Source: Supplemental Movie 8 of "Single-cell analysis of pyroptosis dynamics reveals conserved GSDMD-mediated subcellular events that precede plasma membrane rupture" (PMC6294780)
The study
The authors trigger pyroptosis, a lytic form of regulated cell death, in primary mouse bone marrow-derived macrophages through different inflammasomes, and follow single living cells by spinning disk confocal microscopy.

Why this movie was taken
It is part of the work on mitochondria. Macrophages carrying a functional NLRP1b allele (B6 Nlrp1b+) were preloaded with TMRM (red, a dye sensitive to mitochondrial membrane potential) and filmed in medium containing Sytox Green (green, a DNA dye that enters cells whose plasma membrane has lost integrity). Upper row: mock-treated cell. Lower row: cell treated with FlaTox (protective antigen plus LFn-FlaA), which activates the NAIP5/NLRC4 inflammasome. Left: grey transmitted-light (DIC) image. Right: merged red and green fluorescence, maximum intensity projection of a z-stack. One image every 3 min; the clock reads 00:00 to 03:00 (hours:minutes, inferred from 61 frames), with zero at the start of imaging, when treatment began. Scale bar 10 µm.

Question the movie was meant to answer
Does the mitochondrial TMRM signal change in FlaTox-treated cells compared with mock-treated cells, and how does its timing compare with any Sytox Green signal?

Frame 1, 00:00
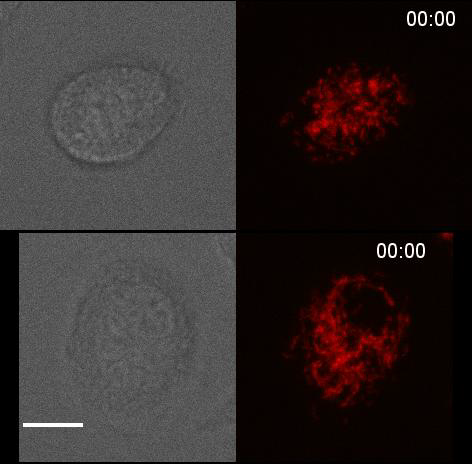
Both macrophages begin with energized mitochondria and sealed plasma membranes. Respiratory-chain proton pumping holds the mitochondrial matrix strongly negative, so the cationic dye TMRM accumulates there, and in both cells it is concentrated in threads and clumps with little diffuse cytosolic signal. In the FlaTox-treated cell the mitochondria form a network around a round TMRM-free area, almost certainly the nucleus; in the mock cell they are packed more evenly across the cell body. Neither nucleus shows Sytox Green, so the dye is still shut out, and transmitted light shows a smooth oval mock cell and a flatter, fainter treated one, a difference that exists before any toxin effect could be expected.

From other work, protective antigen forms a pore that delivers LFn-FlaA from endosomes into the cytosol, where NAIP5 binds the flagellin and recruits NLRC4. The assembled inflammasome activates caspase-1, which cleaves gasdermin D; its N-terminal fragments then perforate the plasma membrane. None of this is visible yet. The experiment asks whether mitochondria lose potential along this route, and whether they do so before Sytox entry, which would suggest an early mitochondrial effect, or only with it, as might follow from ion flux and lysis. The mock cell controls for dye bleaching and phototoxicity.

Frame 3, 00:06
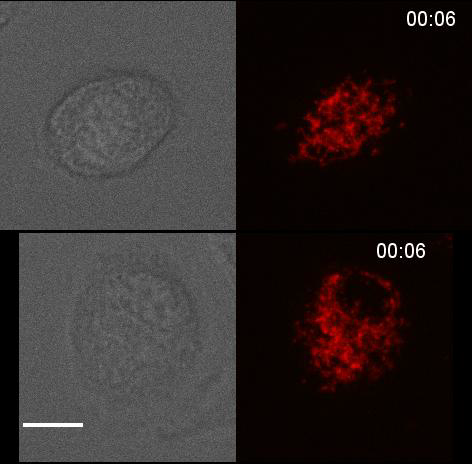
Both macrophages keep their mitochondria energized and their plasma membranes sealed through the first six minutes. TMRM stays concentrated in the mitochondria at similar strength, without spreading into the cytosol, and neither nucleus takes up Sytox Green. What does change is mitochondrial arrangement: the mock cell gathers its mitochondria into a somewhat tighter mesh, while those in the FlaTox-treated cell shift around a nucleus that remains clear of dye. This is probably ordinary transport along microtubules together with small movements of the cells, since it happens with and without toxin.

The treated cell's threads now look slightly shorter and more granular, but the mock network varies as much between time points, so this is not evidence of toxin-induced fission. The steady state fits a lag while toxin is taken up and LFn-FlaA reaches the cytosol; the movie cannot show whether NAIP5/NLRC4 has begun to assemble.

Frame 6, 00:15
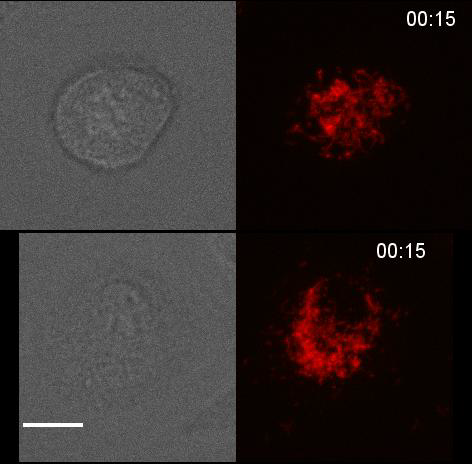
Both macrophages still hold their mitochondrial potential and keep Sytox Green out at 15 minutes, so neither shows mitochondrial depolarization nor membrane rupture. In the FlaTox-treated cell, TMRM-bright mitochondria gradually gather into a dense cup along one side of the nucleus, while the thin rim on its far side becomes patchy. Small, faint mitochondria now also lie scattered outside the main mass.

The treated cell's edge has become hard to follow in transmitted light, which with the outlying mitochondria suggests that it is spreading and thinning; a focus shift could also blur the edge. Local gaps in TMRM are better explained by mitochondria moving away than by depolarization, because the remaining network stays bright and the cytosol shows no clear dye release. The mock cell also rounds slightly and bunches its mitochondria, so remodelling alone cannot be credited to NAIP5/NLRC4 signalling.

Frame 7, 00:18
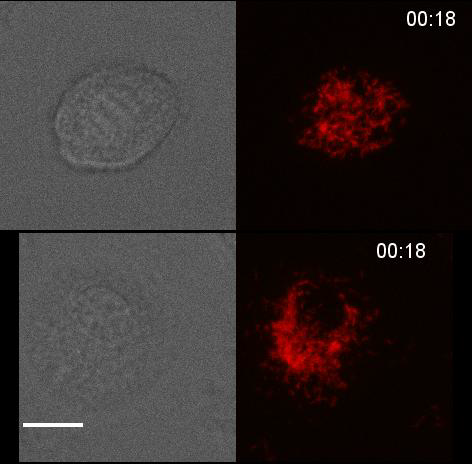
Both macrophages keep polarized mitochondria and an intact membrane barrier: TMRM stays bright and concentrated in mitochondria, and no Sytox Green appears in either nucleus. In the FlaTox-treated cell, the nucleus and its mitochondrial cup shift together by roughly 3-4 µm, seen in both TMRM and transmitted light. This could be the cell body moving over the substrate, although stage drift could contribute.

Within that shift, the mitochondria also rearrange. A thin curved thread now runs around part of the nuclear edge that was nearly bare, while the opposite side of the cup loosens into sparse strands reaching outward. TMRM-positive mitochondria reappearing in a former gap support the earlier reading that such gaps reflect movement rather than lost potential. The mock cell's clumps likewise relax into a finer, more even mesh, so its bunching was transient. Any inflammasome signalling that has begun has not yet visibly affected potential or Sytox exclusion.

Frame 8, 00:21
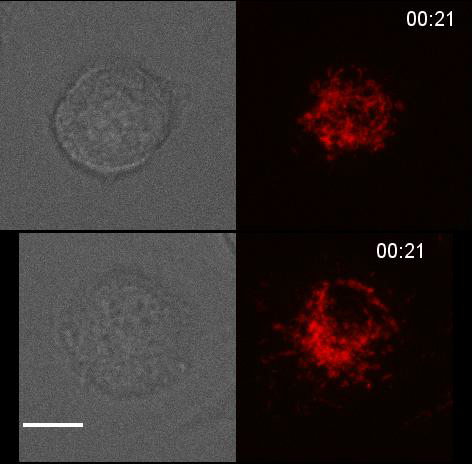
Both macrophages keep their mitochondria energized and exclude Sytox Green at 21 minutes, while the FlaTox-treated cell reverses its movement and goes on remodelling. Its nucleus and mitochondrial cup shift back by about 4-5 µm, to within roughly 1 µm of where they lay at 00:15. Faint mitochondria near the field edge, probably belonging to a neighbour, do not make the same return, which favours a back-and-forth movement of the cell body over stage drift.

Mitochondria now extend the thin thread seen earlier into an almost complete arc around the nucleus, while others spread from the cup as short, separate pieces. Transport along microtubules probably accounts for much of this. Some fragmentation is possible, but a projection at this resolution cannot separate fission from dispersal. The treated cell's rounded outline is also easier to see, perhaps because its edge has thickened or focus has changed.

The mock cell rounds up too and draws its mitochondria into a tighter mesh, so these shape changes are not yet a specific sign of inflammasome activation.

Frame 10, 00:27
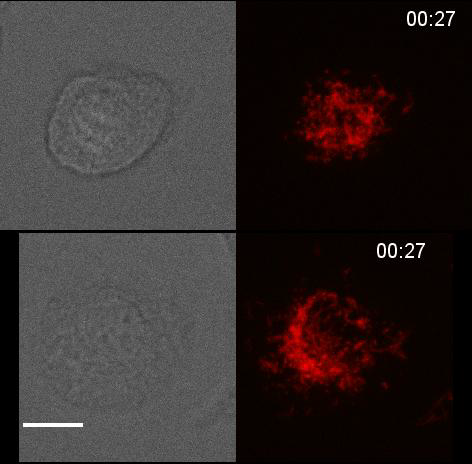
Both macrophages still keep their mitochondria energized and their plasma membranes sealed at 27 minutes: TMRM stays concentrated in bright mitochondria and neither nucleus takes up Sytox Green. In the FlaTox-treated cell, the near-complete mitochondrial arc proves temporary. It breaks into separate clumps on the side away from the cup, while a loose, branching group of mitochondria now reaches outward on that side. Fine, dim threads also cross the formerly clear nuclear area. Because these are threads rather than an even haze, they are probably mitochondria lying above or below the nucleus and merged with it by the projection, not dye released by depolarization.

The treated cell's outline fades again, so it may be flattening, though focus could contribute. The mock cell elongates, and its mitochondria split into clumps at 24 minutes and then rejoin as a mesh, with one piece left outlying. Such reversible remodelling without toxin argues against reading the broken arc as inflammasome-driven fission.

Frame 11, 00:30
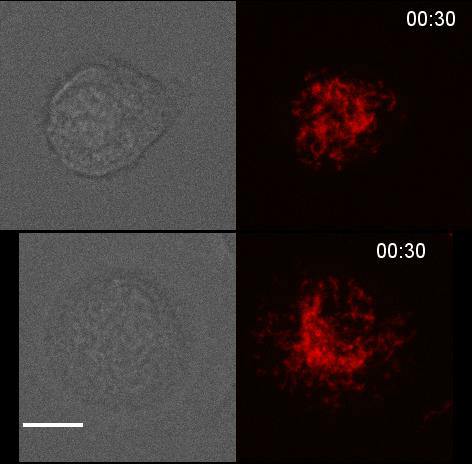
Both macrophages keep their mitochondria energized and their membranes closed to Sytox Green at 30 minutes, so the treated cell still shows neither measured sign of damage. Its mitochondria continue to redistribute: the arc along the nuclear edge opposite the base of the cup has come apart into short strands, several pointing outward, while the cup stays dense and bright. Around it, the branching group has loosened into many small, dim pieces scattered through the outer cytoplasm.

Their dimness probably reflects thin, sparse mitochondria in a spread periphery, since a general loss of potential should also weaken the cup and raise diffuse cytosolic TMRM, and neither is evident. Some fission remains possible. The mock cell also opens its mesh into thicker strands with clear gaps as its outline changes, so remodelling is still not specific to FlaTox, although peripheral scattering is more marked in the treated cell.

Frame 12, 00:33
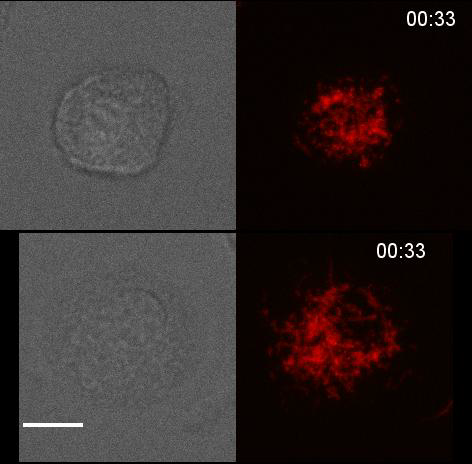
Both macrophages keep their mitochondria polarized and exclude Sytox Green at 33 minutes. In the FlaTox-treated cell, many of the scattered outer mitochondria have drawn back into a coarser, branching network, while the dense cup loosens and the strands around the far side of the nucleus partly rejoin as an arc. One faint, straight thread extends about 5-6 µm outward from the network, probably a mitochondrion pulled along a microtubule, and another strand crosses the nuclear area, most likely above or below it.

This reversal within three minutes weakens the idea that the earlier scattering was lasting, toxin-driven fission. It also shows that the dim outer mitochondria had not simply depolarized as a group, although the projection cannot tell whether pieces fused or only moved together. Transmitted light now shows a curved edge beside the nucleus but no swelling or blebbing. The mock cell retracts its pointed end, rounds up and packs its mitochondria more tightly, so such remodelling still occurs without toxin.

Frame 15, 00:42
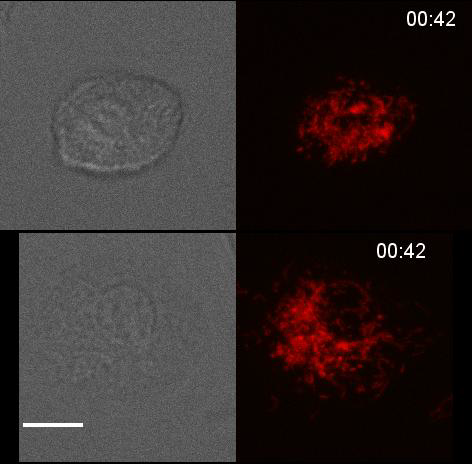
Both macrophages keep their mitochondria energized and exclude Sytox Green through 42 minutes, so FlaTox still causes neither measured change. In the treated cell, the mitochondria become more one-sided in their arrangement. They mass into a dense, bright cup on one side of the nucleus, while the opposite arc thins and sends long, curved strands outward by 39 minutes. Three minutes later those strands are mostly short, faint pieces, and a fine loop outlines part of the nucleus again. Transport probably accounts for most of this, with some fission possible; the bright cup argues against a general loss of potential.

Transmitted light shows a rounded contour about 10 µm across that matches the TMRM-poor area, so the curved edge noted at 33 minutes is probably the nuclear boundary. The same contour was visible at 15-18 minutes and came and went between, so it probably follows cytoplasmic thickness or focus; without Sytox entry, it is not evidence of lysis. The mock cell contracts its network, then elongates and opens it around a central gap.

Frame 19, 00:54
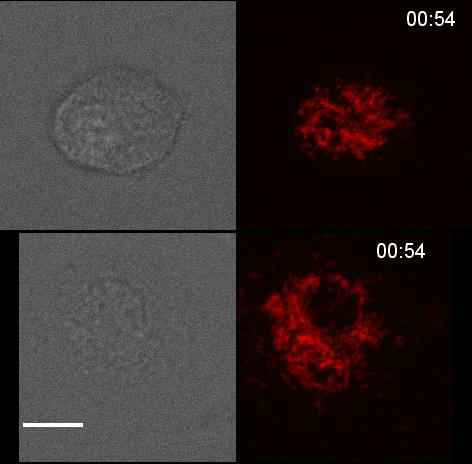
Both macrophages keep their mitochondria energized and exclude Sytox Green through 54 minutes. In the FlaTox-treated cell, mitochondria first reach outward, with long, thin threads extending well beyond the main mass at 48 minutes. They then gather around the nucleus: the arc opposite the cup strengthens by 51 minutes, and by 54 minutes mitochondria enclose the nucleus almost completely. The outer threads have largely gone, leaving small, dim pieces. Inward transport or retraction of the cell margin probably explains most of this, although some outer mitochondria could have fragmented or left the imaged volume.

The enclosed nuclear area remains about 10 µm across, so there is no clear nuclear swelling. Mitochondria also loop around a smaller TMRM-poor space beyond the cup, perhaps a vacuole or simply a gap in the network. The mock cell packs its mitochondria tightly at 48 minutes and reopens the mesh afterward, so perinuclear gathering alone cannot be assigned to NAIP5/NLRC4 signalling.

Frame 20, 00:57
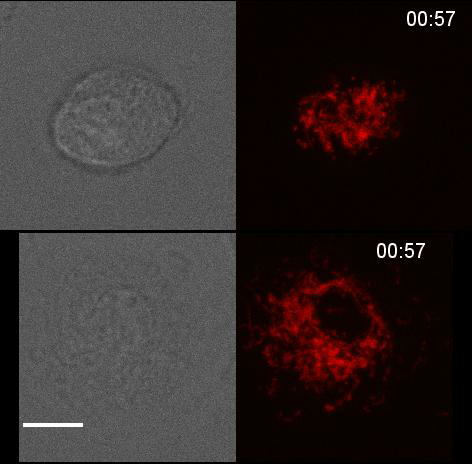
Both macrophages still hold their mitochondrial potential and exclude Sytox Green at 57 minutes, so FlaTox has yet to produce either measured change. In the treated cell, the perinuclear gathering partly reverses. Mitochondria spread outward from the cup as a looser mesh, with short strands and separate pieces reappearing in the outer cytoplasm, while those on the opposite side of the nucleus join into a smoother, nearly continuous arc. The nucleus moves about 2-3 µm with this arc and stays about 10 µm across, so there is still no sign of nuclear swelling.

The small TMRM-poor space beyond the cup is no longer distinct, which favours a passing gap in the network over a lasting vacuole. The treated cell's outline fades as its mitochondria disperse, probably because the cytoplasm is spreading again, though focus could contribute. The mock cell instead becomes a smoother oval and draws its mitochondria slightly closer together.

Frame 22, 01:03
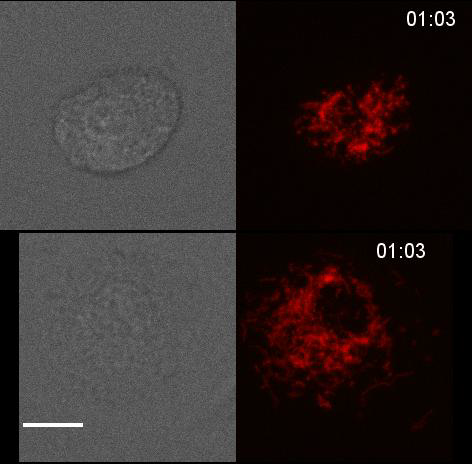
Both macrophages keep their mitochondria energized and exclude Sytox Green just past the one-hour mark, so the treated cell still shows no depolarization or rupture. At 01:00 its mitochondria form a thin, smooth arc along the nuclear edge. By 01:03 the arc has become patchy, with a bright clump at one end, while the cup opens into a looser mesh of fine threads spreading outward. One thin thread, or a chain of them, now runs about 9 µm through the outer cytoplasm where mostly short pieces lay before.

Such elongated mitochondria argue against sustained, cell-wide fragmentation. Whether fusion or stretching along microtubules made the thread cannot be told from a projection. The nucleus stays near 10 µm across, with no clear swelling.

The mock cell compacts its mitochondria slightly at 01:00, then parts them into two lobes joined at one side, as its margin becomes more irregular. Rapid remodelling therefore continues without toxin.

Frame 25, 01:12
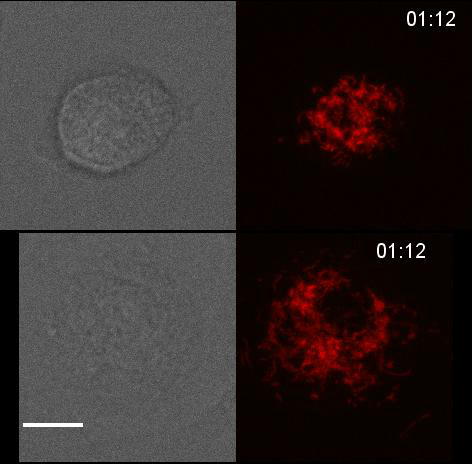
Both macrophages keep their mitochondria energized and exclude Sytox Green through 72 minutes, so FlaTox still causes neither measured change. In the treated cell, mitochondria rejoin by 01:06 as a smooth arc along the nuclear edge, closing the patchy stretch, and by 01:09 they ring the nucleus while thin strands loop outward from the cup. By 01:12 the ring has opened again on one side, the cup has gathered into bright clumps, and most outer loops have given way to shorter, curved pieces.

This repeated closing and opening of the arc fits continuing transport, probably along microtubules, better than a progressive injury. Some fission is possible, but several pieces remain elongated, and the dark nuclear area stays near 10 µm across with no rising TMRM haze.

The mock cell's two mitochondrial lobes rejoin, and by 01:12 its mitochondria pack around a small central gap as the cell rounds, so the split was also temporary.

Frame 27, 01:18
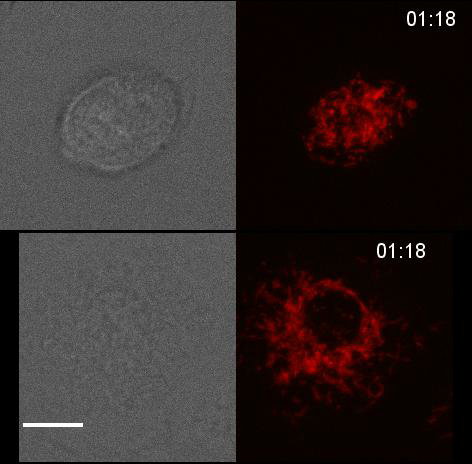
Both macrophages keep their mitochondria energized and exclude Sytox Green through 78 minutes, so FlaTox still causes neither measured change. In the treated cell, the perinuclear ring stays open at 01:15 while longer, branching strands replace many of the short pieces beyond the cup. By 01:18 a smooth, thin arc closes the ring, and the dense cup spreads into a looser mesh with fine strands reaching outward.

Polarized mitochondria probably slide along the nuclear edge and elongate there, although the projection cannot exclude fusion. Their recovery of thread-like form again argues against progressive, cell-wide fragmentation. The nuclear area remains about 10 µm across; its few faint specks are probably mitochondria above or below the nucleus, since an even haze of released TMRM is absent.

The mock cell elongates and stretches its mesh with it, carrying a bright clump to one end, so mitochondrial layout still follows cell shape without toxin.

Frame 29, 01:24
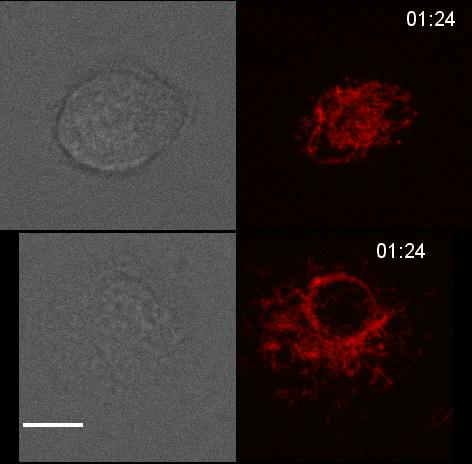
Both macrophages keep their mitochondria energized and exclude Sytox Green through 84 minutes. In the FlaTox-treated cell, mitochondria draw close against the nucleus: the ring thickens on the cup side at 01:21, and by 01:24 it is a sharp, complete band. Beyond it, the cup breaks into clumps and short curved pieces separated by gaps.

The nucleus and its ring shift about 2 µm away from the cup, and the dark area stays near 10-11 µm across, too small a difference to call swelling. Nuclear movement and microtubule transport probably explain much of this sorting, although some outer mitochondria may have divided. Bright TMRM in both ring and clumps argues against cell-wide depolarization. Transmitted light shows the nuclear region more clearly, perhaps because surrounding cytoplasm has thinned or focus has changed.

The mock cell rounds at 01:21, then elongates, gathering most mitochondria centrally while a thin strand curves around a gap near one end. Strong reorganization therefore still occurs without toxin.

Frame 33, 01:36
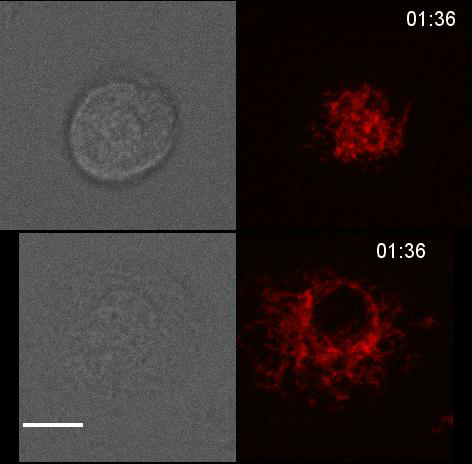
Both macrophages keep their mitochondria energized and exclude Sytox Green through 96 minutes, so FlaTox still causes neither depolarization nor detectable membrane rupture. In the treated cell, the clumps and short pieces beyond the cup draw into a dense mass against the nucleus by 01:30, then open by 01:33 into a broad mesh of curved threads. By 01:36 the sharp perinuclear band has thinned and frayed on the side away from the cup, while mitochondria thicken along two flanks of the nucleus.

Shuttling between nucleus and periphery, probably along microtubules, explains this better than injury: the outer mitochondria are again branched and TMRM-bright, which weakens the suggestion that the clumps seen at 01:24 came from lasting fission. The nuclear area stays near 10 µm across, without swelling or diffuse TMRM.

The mock cell shortens from an oval to a nearly round outline and packs its mitochondria centrally, leaving a mitochondria-poor rim, so perinuclear or central gathering still does not require toxin.

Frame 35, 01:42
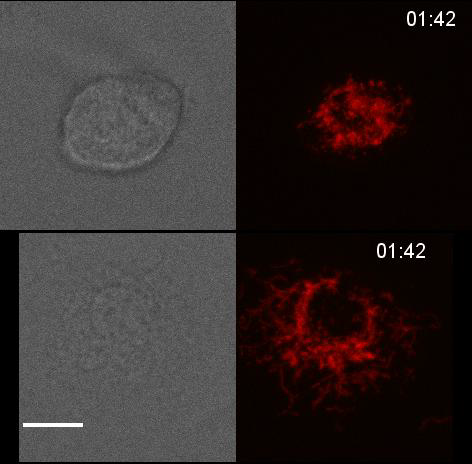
Both macrophages keep their mitochondria energized and exclude Sytox Green through 102 minutes, so FlaTox still causes neither measured change. In the treated cell, mitochondria now extend outward on several sides. The band around the nucleus parts on the side away from the cup by 01:39, as fine threads appear beyond one flank. By 01:42 that gap has widened, and long, branching threads radiate from the cup and from both flanks of the nucleus.

Outward transport along microtubules in a spreading cell probably explains this, and the treated cell's even fainter outline in transmitted light fits thinning, though focus could contribute. Such elongated, TMRM-bright mitochondria are the opposite of what inflammasome-driven fragmentation or depolarization would produce. The nuclear area stays near 10 µm across, with only faint specks and no even haze.

The mock cell lengthens from nearly round to oval, and its compact mitochondrial mass opens around a central gap, so network opening also occurs without toxin.

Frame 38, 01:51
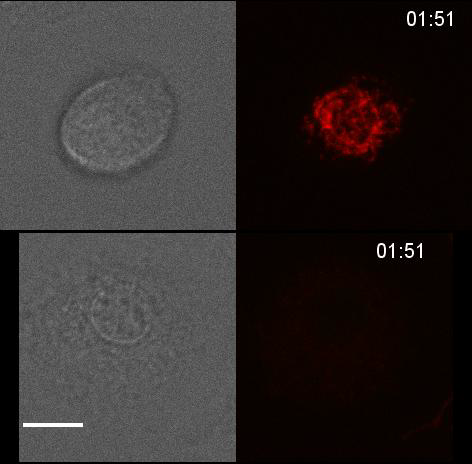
The FlaTox-treated macrophage abruptly loses its mitochondrial membrane potential between 108 and 111 minutes. Its perinuclear band breaks into clumps at 01:45, but at 01:48 TMRM is as strong as before, although many mitochondria now look beaded and short, possibly early fragmentation. By 01:51 no mitochondrial structure remains. A diffuse haze fills the cell outside the nucleus at roughly one-sixth of the earlier displayed signal. Faint threads in a neighbour and the bright mock mitochondria keep their TMRM, which argues against bleaching or focus loss.

Sytox Green is still absent, so depolarization precedes detectable Sytox entry. That does not prove mitochondria fail first: gasdermin D pores could already pass ions, disturbing calcium and plasma membrane potential before DNA staining is detectable. Direct damage is another possibility, since gasdermin D fragments can permeabilize mitochondria in other work (PMC6459836). Because so little cytosolic TMRM remains, much of the released dye has probably also left the cell, which would fit plasma membrane depolarization or leak.

Transmitted light simultaneously reveals a sharp nuclear outline, still about 10 µm across, and granular surroundings, perhaps from cytoplasmic flattening or changed density.

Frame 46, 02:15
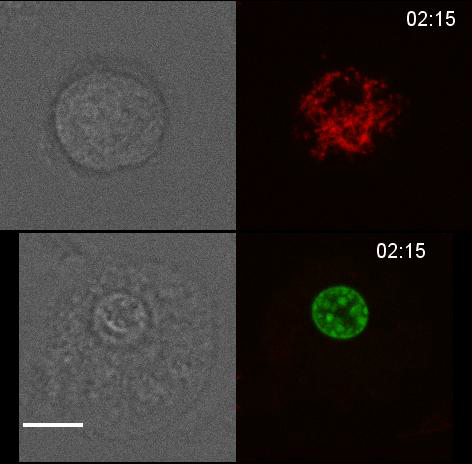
The FlaTox-treated macrophage's plasma membrane now becomes permeable to Sytox Green, minutes after its mitochondria depolarized. Nuclear staining is barely detectable at 01:54 and clear by 01:57, and it keeps rising: the mean nuclear signal nearly doubles between 02:00 and 02:15 and is still climbing, while TMRM never recovers. Potential loss therefore precedes detectable Sytox by one frame, a true gap of at most about six minutes, which still allows earlier ion flux through gasdermin D pores. Gasdermin pores 15-21.5 nm wide (PMC12547243) could also admit a dye this small, and during pyroptosis Sytox entry does not require the rupture protein NINJ1 (PMC10657445), so Sytox need not mean full rupture.

Sytox picks out bright chromocentres, the compact AT-rich DNA of mouse nuclei, around darker areas that are probably nucleoli. The nucleus stays in one piece but shrinks and rounds, from about 10.5 to 9.4 µm, roughly a fifth of its projected area, without apoptotic-style fragmentation. Around it, transmitted light shows a broad, flat, granular cell body that persists, probably after losing soluble cytosol.

The mock cell keeps remodelling its TMRM-bright mitochondria and excludes Sytox, which argues against imaging damage as the cause.

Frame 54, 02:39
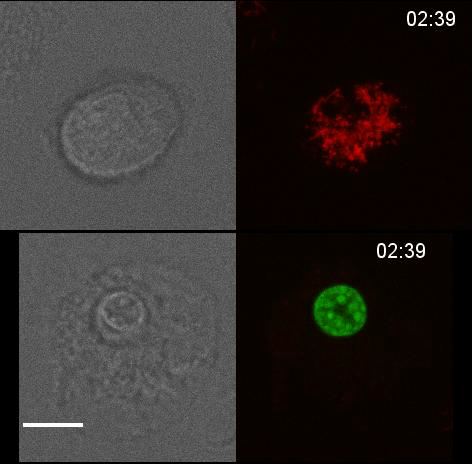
The FlaTox-treated macrophage now persists as a permeabilized, immobile corpse. TMRM stays near background, so its mitochondria have not re-established potential. Nuclear Sytox Green rises by about another fifth and then flattens from around 02:27, probably because dye binding to accessible DNA approaches equilibrium. Early on, this cell moved its nucleus by micrometres between frames; now the nucleus stays within less than a micrometre over 24 minutes and its chromocentres keep nearly the same pattern. That stillness fits a loss of ATP-driven motility, although ATP is not measured here and the nucleus had already slowed to about half a micrometre per frame just before the collapse.

The nucleus continues to shrink slowly, from about 9.4 to 8.9 µm, and becomes more circular while staying in one piece, so chromatin is probably compacting mildly without apoptotic fragmentation. The flat cell body persists, and its granules look coarser and somewhat closer to the nucleus; residual structures may be settling or shrinking, but focus could contribute.

The mock cell elongates while its TMRM-bright mitochondria close around a dark, probably nuclear, area by 02:36 and part again by 02:39, still without Sytox entry. Mitochondrial transport and membrane integrity therefore survive the same imaging.

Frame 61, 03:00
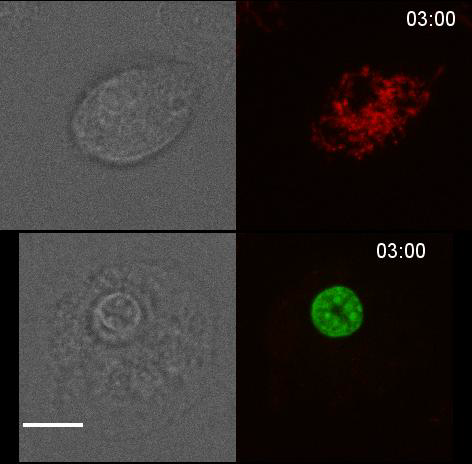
The FlaTox-treated macrophage remains a permeabilized corpse to the end. Its mitochondria never regain TMRM, and the Sytox-stained nucleus stays in one piece with the same chromocentre pattern, slowing its shrinkage to only about 8.9 to 8.8 µm. Its granular remains also persist, without apoptotic-style breakup.

At 02:51-02:54 a neighbour in the same field brings bright, thread-like mitochondria into view and withdraws them by 02:57, when fainter threads show at another edge. Since such cells presumably met the same toxin, NAIP5/NLRC4 responses probably differ between cells in timing or strength, and failed TMRM detection cannot explain the dead cell's darkness.

The mock cell stays energized and Sytox-negative for three hours. It moves about 3-4 µm, mostly between 02:51 and 02:54, and elongates, while its mitochondria cover the probable nuclear area at 02:45, then part around it again and send a thin strand toward one end.

In this one pair of cells, potential collapses by 01:51, just before detectable Sytox entry at 01:54. That order cannot show whether mitochondrial damage or earlier ion flux through gasdermin D pores comes first.

